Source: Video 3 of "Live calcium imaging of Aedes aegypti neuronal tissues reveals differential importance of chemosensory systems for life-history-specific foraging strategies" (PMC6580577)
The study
The authors made mosquitoes carrying the calcium sensor GCaMP6s under the broadly active polyubiquitin promoter, and used them to record nerve and muscle activity in live adults and larvae.

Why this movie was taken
It is part of the first tests of the sensor in adult sensory organs. It shows a live adult GCaMP6s/+/+ female (wild-type background), captioned as the right compound eye, where the authors measured clusters of ommatidia. Adults were chilled, then laid on their side on double-sided tape with antennae and proboscis stuck down. Green is GCaMP6s, brighter when calcium rises; the grey image is probably transmitted light (not stated). Leica SP5 confocal, 10x, single panel. Adults in this series were stimulated with CO2; methods give at least 15 s of inactivity, then 35 s more, but the stimulus time in this file is not marked. Frame interval and scale are not given. The lower part of the last frame is black, probably an incomplete scan.

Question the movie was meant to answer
Does calcium signal in the adult eye change over the recording, and if so where and when?

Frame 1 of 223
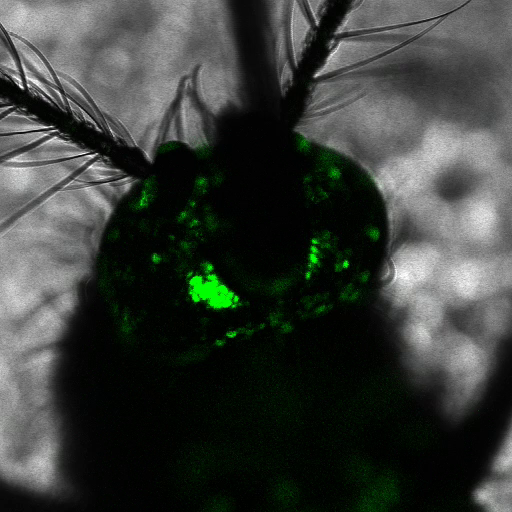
The head of a live female *Aedes aegypti* carries two large compound eyes flanking the bases of the antennae and proboscis. Each eye is an array of ommatidia, in which a lens focuses light onto photoreceptors screened by pigment cells. In insect photoreceptors generally, light-activated rhodopsin works through phospholipase C to open TRP-family channels, and calcium enters. CO2 is instead detected by neurons in the maxillary palps; in other work on *Aedes*, it heightens the response to visual targets through the brain. The experiment asks whether calcium in the eye changes during the recording. Any rise could reflect CO2, but also the excitation laser, which is itself visible light, or movement.

At the start, GCaMP6s signal is very uneven. One compact cluster of rounded units beside the proboscis base is intensely bright, probably neighbouring ommatidia, while a smaller group across the midline and scattered spots elsewhere are dimmer and much of the head is dark. Dark screening pigment and cuticle probably hide much of the signal. Because the polyubiquitin promoter is broadly active, photoreceptors, support cells or underlying tissue could contribute. A single frame cannot separate high calcium from abundant sensor or a clearer optical path, so this is only a baseline, and the near-saturated cluster may mask further rises.

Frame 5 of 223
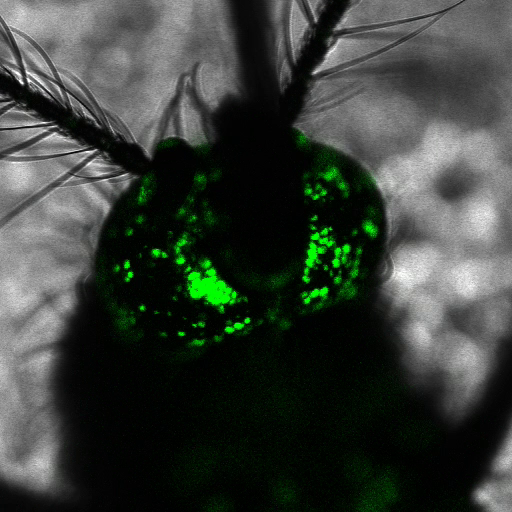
Ommatidia in both eyes are gaining GCaMP6s signal, so calcium is probably rising across much of the visible retina. Little changes at first. Then units beside the proboscis base in the eye opposite the bright cluster brighten, followed by more of their neighbours, the rear margins and scattered units farther out. More than half of the units that can be followed have now at least doubled, but they start at different times, so the rise is staggered, unit by unit. The original cluster was already near saturation and barely changes.

The dim signal behind the head stays about the same, which argues against a general gain in brightness. The head moves slightly away from the body, so refocusing could contribute, but known units brighten several-fold in place. The scanning laser could be driving photoreceptors, yet fruit-fly photoreceptors carrying GCaMP respond within 25 ms and peak within 300 ms of a flash [PMC5472182], whereas these units wait one or more whole scans. Unless the scans are very fast, support cells or arousal are as plausible. The protocol leaves at least 15 s before CO2, so if the file starts with the recording, this rise probably precedes the gas.

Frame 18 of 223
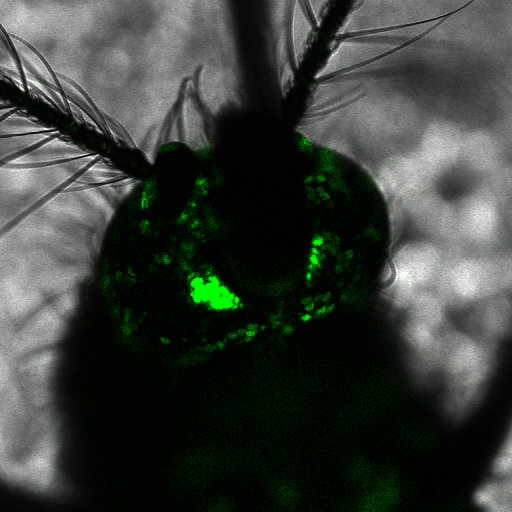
The ommatidia now lose most of the signal they had gained, so the earlier rise was a transient. Units across the outer part of both eyes fade after the first few frames, and about half the average gain is gone within five or six. The row closest to the proboscis base in the eye opposite the bright cluster stays brighter for longer. A few units go their own way: one on the rear margin near the midline and, later, one at the row's front end flare while their neighbours dim. The original cluster remains near saturation, which could hide a fall there.

The decline would fit calcium being pumped out of the cells. Light adaptation is one cause, since in flies calcium entry feeds back to reduce channel opening, but the late flares show that the units do not share one time course. Screening pigment also moves in the light in many insects and could mask the sensor. Some spots become blurrier, but most fading precedes the brief pull of the head toward the body at the end. Signal behind the head stays roughly steady, arguing against general bleaching. A CO2 effect still cannot be assigned.

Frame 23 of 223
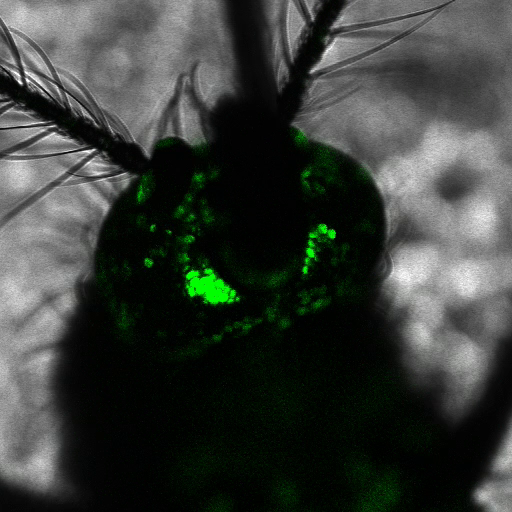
A few ommatidia now brighten while others keep fading, so the eyes no longer share one rise and fall. The head first finishes its brief pull toward the body and relaxes. Single units then stand out: one at the end of the bright row beside the proboscis base, then its neighbour, plus isolated units in the eye that holds the original cluster. Most units along the rear margin dim further.

The original cluster breaks up into separate rounded units as the head relaxes, which fits sharper focus. Each lens also accepts light from a narrow angle, and in dye-filled insect eyes only ommatidia aimed along the microscope axis shine [PMC8553845], so a turn of the head could select different units. Yet such a turn should alter many neighbours together, whereas here a few units rise several-fold, one after another, and most around them do not. Local calcium rises, in photoreceptors or support cells, are therefore the better reading. The pull itself probably reflects muscle activity; whether CO2 provoked it is unknown.

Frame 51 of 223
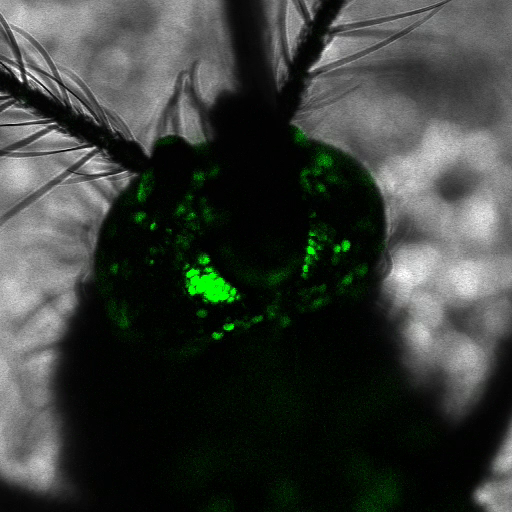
Single ommatidia, or small groups of them, now brighten and fade out of step with one another, which suggests separate local calcium transients rather than one shared response. The two units at the end of the row beside the proboscis base dim first, and a few at the outer rear of the cluster's eye light briefly. A row-front unit lights again, then units farther out in both eyes, others along the rear margin and a loose group toward the front. The clearest is a single ommatidium just behind the original cluster: it leaps more than tenfold within about two scans, then fades smoothly while its neighbours hold steady.

That fast rise and slower fall, in one unit, is what a calcium transient reported by GCaMP6s looks like. Midway, the head again pulls briefly toward the body and relaxes, as at the end of the first fall, but the unit behind the cluster fires several frames later with the head nearly still. Continuous laser scanning would not by itself set such staggered timing. Support or pigment cells, which show calcium waves in developing fly eyes, are as plausible a source as photoreceptors. No front spreads consistently between neighbours, and the original cluster remains saturated.

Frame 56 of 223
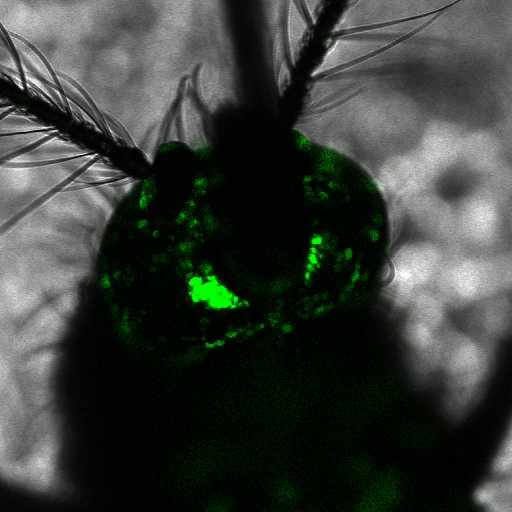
Calcium signal keeps changing hands between ommatidia: the row beside the proboscis base strengthens while the pair just outside it fades. The row brightens first along its length, then a unit at its front end becomes one of the brightest. Isolated units near the outer edges of both eyes also gain signal, while the bright rear-margin units behind the original cluster dim into a string of more even points. The original cluster fuses into a more solid patch, probably because its units blur as the head moves.

The head pulls toward the body while the body stays put. This is the third such pull, 18 to 19 frames after each of the last two and about half an ommatidium's width, so a rhythm in the neck muscles or in blood pressure is probably moving it. In other mosquitoes the abdomen contracts periodically [PMC2944847]. Much of the exchange in the eyes begins before the pull, and close neighbours change in opposite directions, which favours local calcium changes over a turn of the lenses. A synchronous response, such as CO2-driven arousal might give, is not evident.

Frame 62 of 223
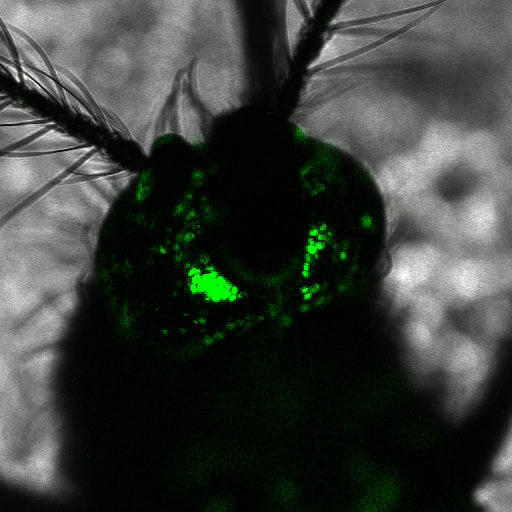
Calcium signal is now recruited next to ommatidia that were already bright. In the eye opposite the original cluster, the row beside the proboscis base stays strong while adjacent units light up beside its front end, making it two or three units wide, and a small group at its rear end brightens from near background. A unit near the outer edge follows late. Meanwhile the strings along that eye's outer rear margin fade, and small points appear behind the original cluster, so the change is not a general rise.

The head relaxes from its pull as this happens, and the original cluster again resolves into rounded units, so focus sharpens. The recruited units nevertheless light one after another, several-fold and among neighbours that stay dim, after most of the return is over. Local calcium rises therefore explain them better than a new viewing angle. The proboscis swings sideways only at the end, after most units have brightened, so that movement did not trigger them. A few dim units look like rings, perhaps from support or pigment cells around the photoreceptors, though defocus could do the same.

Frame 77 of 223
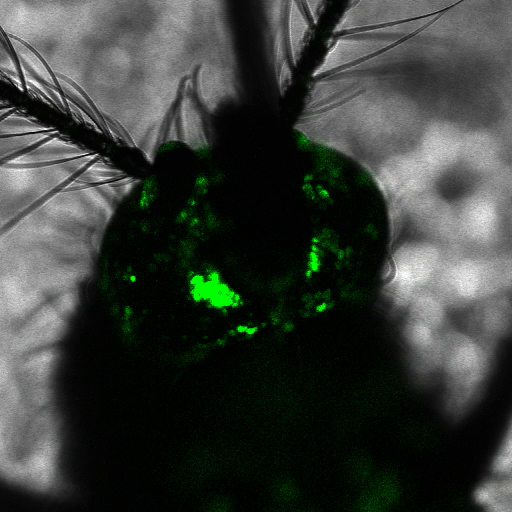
Ommatidia recruited around the row beside the proboscis base mostly lose signal again, while other groups take over, so the widening at frame 62 was transient. Units at the row's rear end brighten first, then dim to ring-like outlines except for one. Those beside its front end last somewhat longer before fading, leaving a narrow file. A few units toward the outer side of the original cluster's eye flash briefly. Toward the front of the opposite eye a small group strengthens, and later two or three neighbours on the rear margin near the midline become bright.

The proboscis swings early, but the head then stays nearly still while most of these exchanges occur, which favours local calcium changes over a new viewing angle. Small movements inside the eye or of screening pigment remain possible. Only at the end does the head slip toward the body, when the original cluster fuses again, so that fusion is probably optical. The eyes show no shared onset that would suggest a CO2 response.

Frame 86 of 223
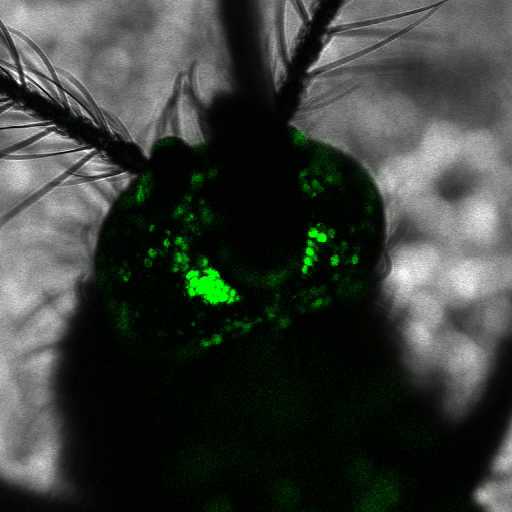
Ommatidia gain signal in both eyes, but in different places and not together. In the original cluster's eye, a unit just in front of the cluster brightens first, then others farther forward and outward, leaving a loose chain toward the antenna. In the opposite eye, a unit beside the front end of the proboscis row lights up soon after and fades, and only near the end does a strong pair appear there. Meanwhile the bright rear-margin units near the midline dim, as does the bright unit at the rear of the row.

The head relaxes from another pull within the first few frames, and the cluster and row resolve into rounded units. The first unit in front of the cluster rises during that return, but the chain keeps growing and the strong pair appears after it is over. The unit that flashes and fades, and the different timing of adjacent units, also fit local calcium transients better than a change of viewing angle. The stepwise recruitment gives no clear sign of a shared CO2 response.

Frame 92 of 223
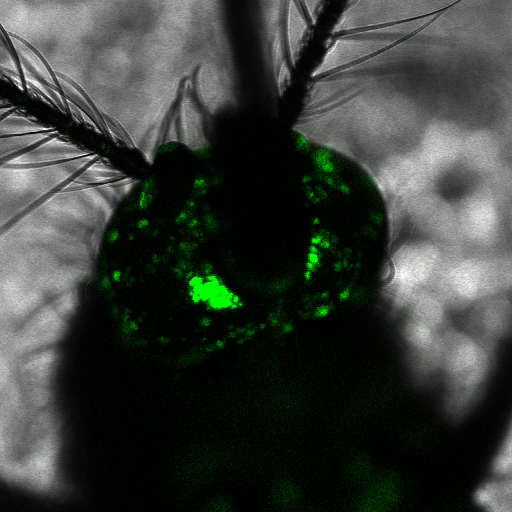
Ommatidia near the outer margins of both eyes now gain GCaMP6s signal while those nearer the midline lose it. In the original cluster's eye, a unit near the antenna brightens first, followed by others along the outer and outer-rear edge, as the loose chain in front of the cluster fades. In the opposite eye, a patch near the front edge and a unit on the outer rear margin strengthen a little later, while the bright pair at the row's front end dims, leaving a narrow file.

The head is almost still through most of this and only then makes its next pull toward the body, so that pull did not start the recruitment. The outer units rise one at a time over several frames, which favours local calcium rises, although a small movement along the focus axis could also bring the outer ommatidia of both domed eyes into the optical section. The pair was already dimming before the pull, so its fading needs no optical cause. At the very end the single ommatidium behind the cluster, which flared before frame 51, begins to rise again. Opposite changes within each eye again argue against a uniform CO2 response.

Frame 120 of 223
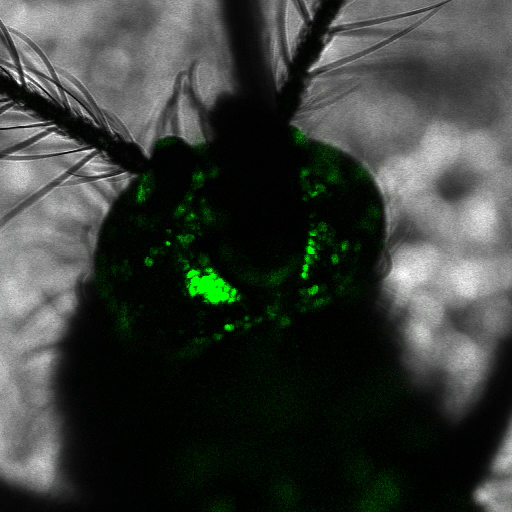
A single ommatidium behind the original cluster now repeats its earlier transient almost exactly: it peaks just after the interval opens, about tenfold above rest, and fades over roughly ten frames. The outer-margin units dim meanwhile, and brief local rises move through other groups. An outer-edge unit in the opposite eye and the outer rear margin of the cluster's eye light next. Then the proboscis row gains a bright neighbour at its front end just as a small group farther forward peaks, and both fade. At the end a single unit shines on the rear margin near the midline.

The head pulls toward the body at the start and again near frame 112, with the row's widening and the forward group coinciding with the second pull. Those units were dim during the pulls at frames 56 and 77, so the pull does not simply bring them into view. The repeated shape and size of the solitary transient, at a site whose signal stays flat in between, strongly favours calcium over lens angle. The source may be photoreceptors or support cells. The staggered timing still shows no shared response attributable to CO2.

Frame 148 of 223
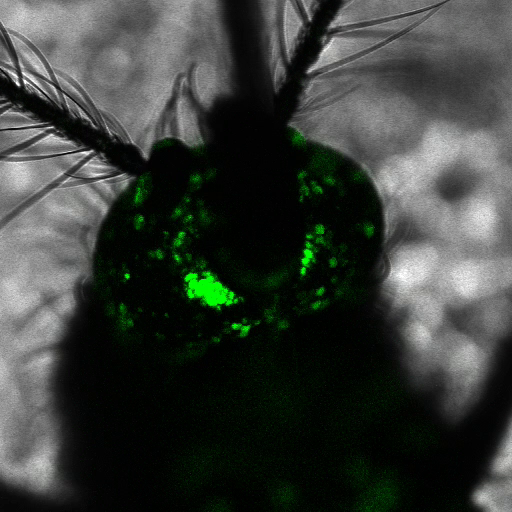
The same ommatidia are being recruited again, so parts of the retina seem to switch on repeatedly. In the eye opposite the original cluster, units behind the proboscis row brighten first. Neighbours then widen the row's front end, as before frames 62, 86 and 112, flaring at different times before most dim. One or two rear units flare again later and fade. In the original cluster's eye, an outer-rear unit lights next, then a small group on the rear margin near the midline, and finally units just in front of the cluster.

The head makes another pull toward the body near frame 131, holds it for about five frames and relaxes. The units behind the row brighten before the pull, some row-front neighbours brighten before it and others during it, and the rear-margin group only after it. No single head position therefore reveals these units. That fits recurring local calcium transients in photoreceptors or support cells. Flies do have muscles that shift the retina under fixed lenses [PMC10103069], but such a shift should change a whole region together. The original cluster stays saturated, and the staggered timing offers no CO2-like onset.

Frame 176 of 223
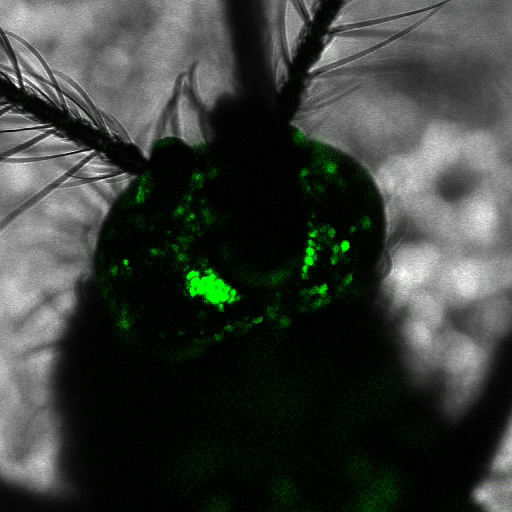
Many ommatidia flash singly again, and along the rear margin of the cluster's eye the flashes seem to travel. The group near the midline dims, a unit farther outward lights, then a short string farther out still; the brightest spot then appears partway back toward the midline before fading into an even string. The solitary ommatidium behind the cluster fires a third matching transient at the start, rising about tenfold in two scans and fading over ten or so. In the opposite eye, units behind the proboscis row and beside its front end dim while a front-edge patch strengthens; later the rear units, row and front neighbours recover, followed by a very bright unit farther outward.

The head pulls toward the body at the start and again near the end, and early on the head and body together shift sideways and largely return. The marginal flashes continue between these movements. A calcium wave passing between neighbours could carry signal outward, but the jump back makes independent transients more likely, and a retinal shift should move whole neighbourhoods rather than single units. No CO2-like sustained rise appears.

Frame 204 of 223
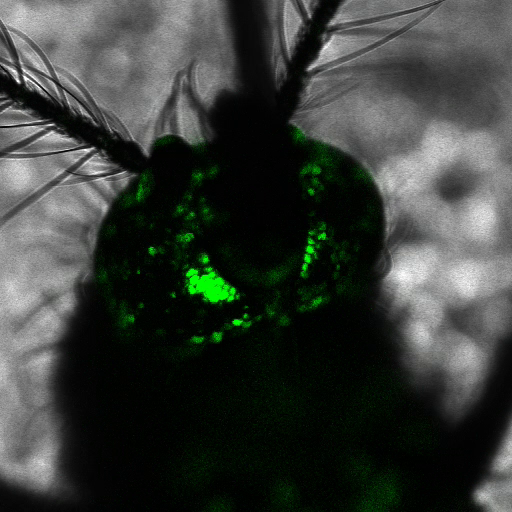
Activity moves toward the rear of both eyes, but the two eyes then part company. In the eye opposite the original cluster, the very bright outlying unit fades first, while the proboscis row and its front-end neighbours peak. Those neighbours then dim as discrete units behind the row flare, and two units light on the rear margin of the original cluster's eye. Later the units behind the row fade, while the margin in the other eye dims, then brightens again as several units light at different times on its outer stretch and near the midline.

The flares behind the row coincide with another pull of the head toward the body and a blurring of the cluster, so optics may add to them. The second margin rise comes with the head nearly still and no matching rise opposite, and its units light at different moments, so neither the pull nor a shared retinal movement can explain everything. Local calcium transients are the better reading, and brief flashes of single units in front of the cluster fit it too. The signal in the body stays steady, and no sustained, CO2-like rise appears.

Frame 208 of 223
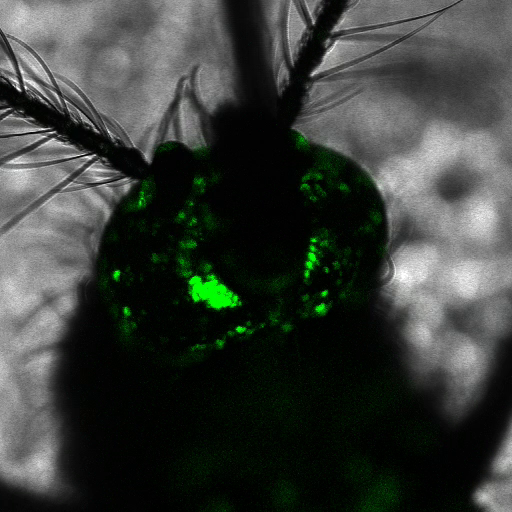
Signal is handed over again between ommatidia in both eyes, and most of the exchange happens before the head visibly moves. In the eye opposite the original cluster, a unit behind the proboscis row brightens first and is soon joined by a neighbour, while units beside the row's front end fade. In the cluster's own eye, a unit near the outer edge then rises from background over two frames as one farther in weakens, and another outer-rear unit follows late. The rear margin dims to a more even string.

That stepwise rise with the head nearly still fits local calcium transients in photoreceptors or support cells. The paired inner loss and outer gain, however, would also fit a small retinal or focus shift, and the cluster begins to fuse before the head slips toward the body at the end. Ring-like units near the front of the opposite eye sharpen with that slip, so they are probably partly optical. The two eyes still show no common, sustained rise attributable to CO2.

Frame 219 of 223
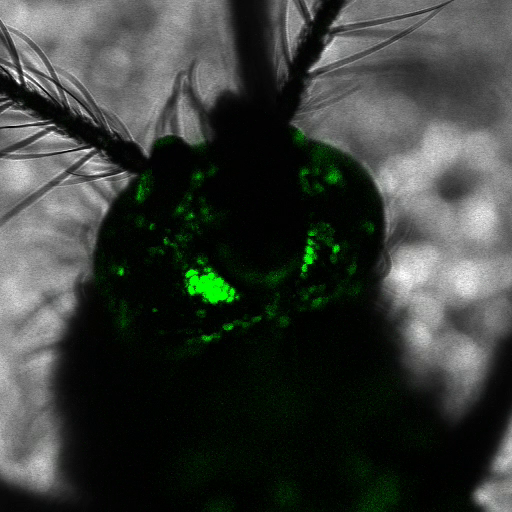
The solitary ommatidium just behind the original cluster fires a fourth matching transient: it leaps about sixfold between one scan and the next, peaks and fades over the rest of the interval. Around it, calcium signal steps between other ommatidia. In the same eye a unit near the antenna lights briefly, an inner neighbour brightens as it dims, and fainter points appear farther in. The outer-edge unit that rose last time fades, then returns at the end, and a few rear-margin units peak later before dimming. In the opposite eye, units beside the front of the proboscis row flare early as those behind the row fade, the row persists, and a front-edge unit strengthens late.

The head completes its pull and relaxes within about four frames, sharpening the cluster, and the proboscis swings briefly late on. The transient begins near the peak of the pull, as two of its three earlier ones did, so movement might help trigger it; but the unit stayed silent through most pulls and its fade continues with the head nearly still. The unit that fades and returns also fits local calcium transients. No shared, sustained rise attributable to CO2 appears.

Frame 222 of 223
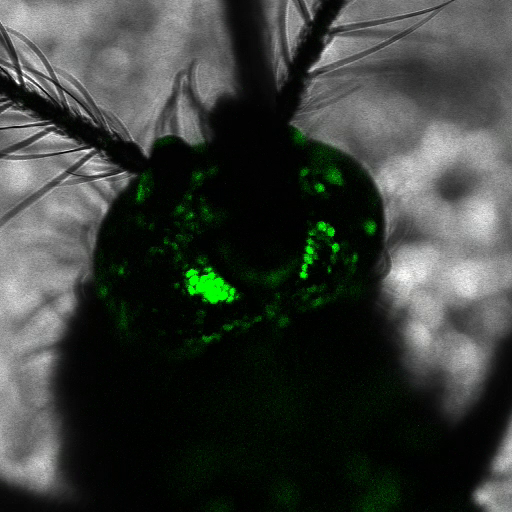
Ommatidia beside the front end of the proboscis row switch on once more, at the site that also widened before frames 62 and 86 and near frames 112 and 134. A unit in the front-edge group of the same eye brightens first. One frame later the row's front-end neighbours change from dim rings to bright discs, while a unit near the outer edge strengthens, and all of them stay bright. In the original cluster's eye, the outer-edge unit that had returned fades again as a fainter one appears behind it.

The head stays almost still and the rings fill in place, so a local calcium rise fits, perhaps in photoreceptors at the centre of each ommatidium with sensor-bearing support cells forming the rim. A small retinal movement that brings the centres into line with their lenses could look the same, but it should also alter the ommatidia around them, and most of those hold steady. The eyes again change separately, giving no shared onset attributable to CO2.

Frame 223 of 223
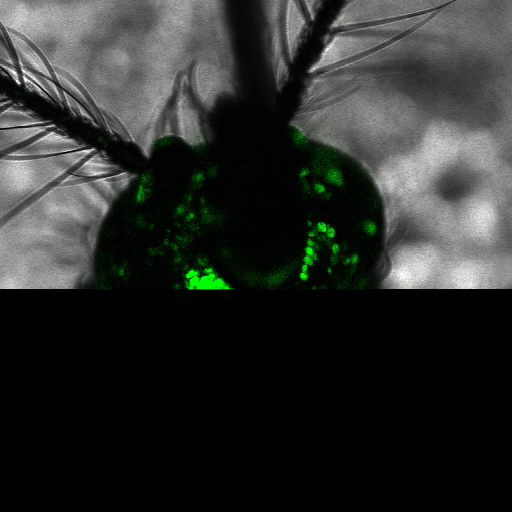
The ommatidia that can still be seen hold essentially the same signal as one frame earlier. In the eye opposite the original cluster, the proboscis row, its newly filled front-end neighbours, the front-edge group and the outer unit all remain bright, so the latest recruitment outlasts a single scan. Small differences between units are within frame-to-frame flicker. The scan stops partway through the cluster, so the loss of the rear margin and body is not a fall in calcium.

Over the whole recording, signal does change: an early rise and fall in both eyes, then separate, recurring flashes of single ommatidia that rise in about two frames and usually fade more slowly. Neighbours flash independently, and the flashes do not follow the head's regular pulls toward the body, so local calcium transients in photoreceptors or support cells are the best reading; retinal movement and shifting lens angles probably add only a little. The saturated cluster cannot report further rises, and without a stimulus mark or an unstimulated control, nothing here can be assigned to CO2.

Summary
The compound eyes of this live female *Aedes aegypti* contain ommatidia, each with a lens above photoreceptors and screening pigment cells. GCaMP6s is broadly expressed, so signal may come from photoreceptors, support cells or deeper tissue.

At frame 1 one cluster beside the proboscis base was nearly saturated, and most other units were dim. From about frame 3 ommatidia in both eyes brightened, about two thirds of those that could be followed by frame 6, and most had faded by frame 18 while body signal stayed roughly steady. From about frame 21 to the end, single ommatidia flashed repeatedly and out of step, rising in about two frames and usually fading more slowly. One unit behind the cluster gave four nearly identical tenfold transients, near frames 45, 94, 150 and 211. The head also pulled toward the body eleven times, every 16 to 25 frames. The flashes as a whole did not follow those pulls, and neighbours were nearly independent, so most are probably local calcium transients; optics and focus add a little.

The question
Yes, GCaMP6s signal in the eye changes: a rise across both eyes peaking near frames 5 to 7, a fall by frame 18, then separate flashes of single ommatidia through frame 222. The clearest sites are the unit behind the cluster, the units beside the proboscis row and the rear margin; compare frames 1, 6, 18, 45, 94 and 144. Calcium is the best reading of the later flashes, although there is no calcium-insensitive reference. The saturated cluster cannot report further rises, and frame 223 is incomplete. Without a stimulus mark, frame interval or unstimulated control, no change can be assigned to CO2. The one shared rise comes so early that it probably precedes the gas, if the file starts with the recording, and no comparable shared rise follows.

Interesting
1. Single ommatidia fire recurrent, stereotyped transients independently of their neighbours. Retinal muscles, known in fruit flies [PMC10103069], should shift whole regions together, so I am fairly confident these are calcium events, but not of the cell type. Fruit-fly photoreceptors answer light within 25 ms [PMC5472182], so steady scanning does not easily explain such scattered timing. Cell-specific GCaMP with a calcium-insensitive red protein would test it.

2. Bright groups flank the proboscis base in both eyes, one much larger. Those ommatidia may simply point at the objective, as in the fluorescent pseudopupil of dye-filled insect eyes [PMC8553845], with head tilt causing the asymmetry; greater sensor abundance or calcium is possible. My confidence is moderate. If the cause is optical, rotating the head should move the bright patch to other ommatidia.

3. The head's pulls recur at fairly regular intervals while the body mostly stays still. Neck muscles or pulses of blood pressure may drive them; other mosquitoes show periodic abdominal contractions [PMC2944847]. I am confident of the rhythm, not its cause. Imaging heart, abdomen and neck together, with a known frame interval, would separate these.

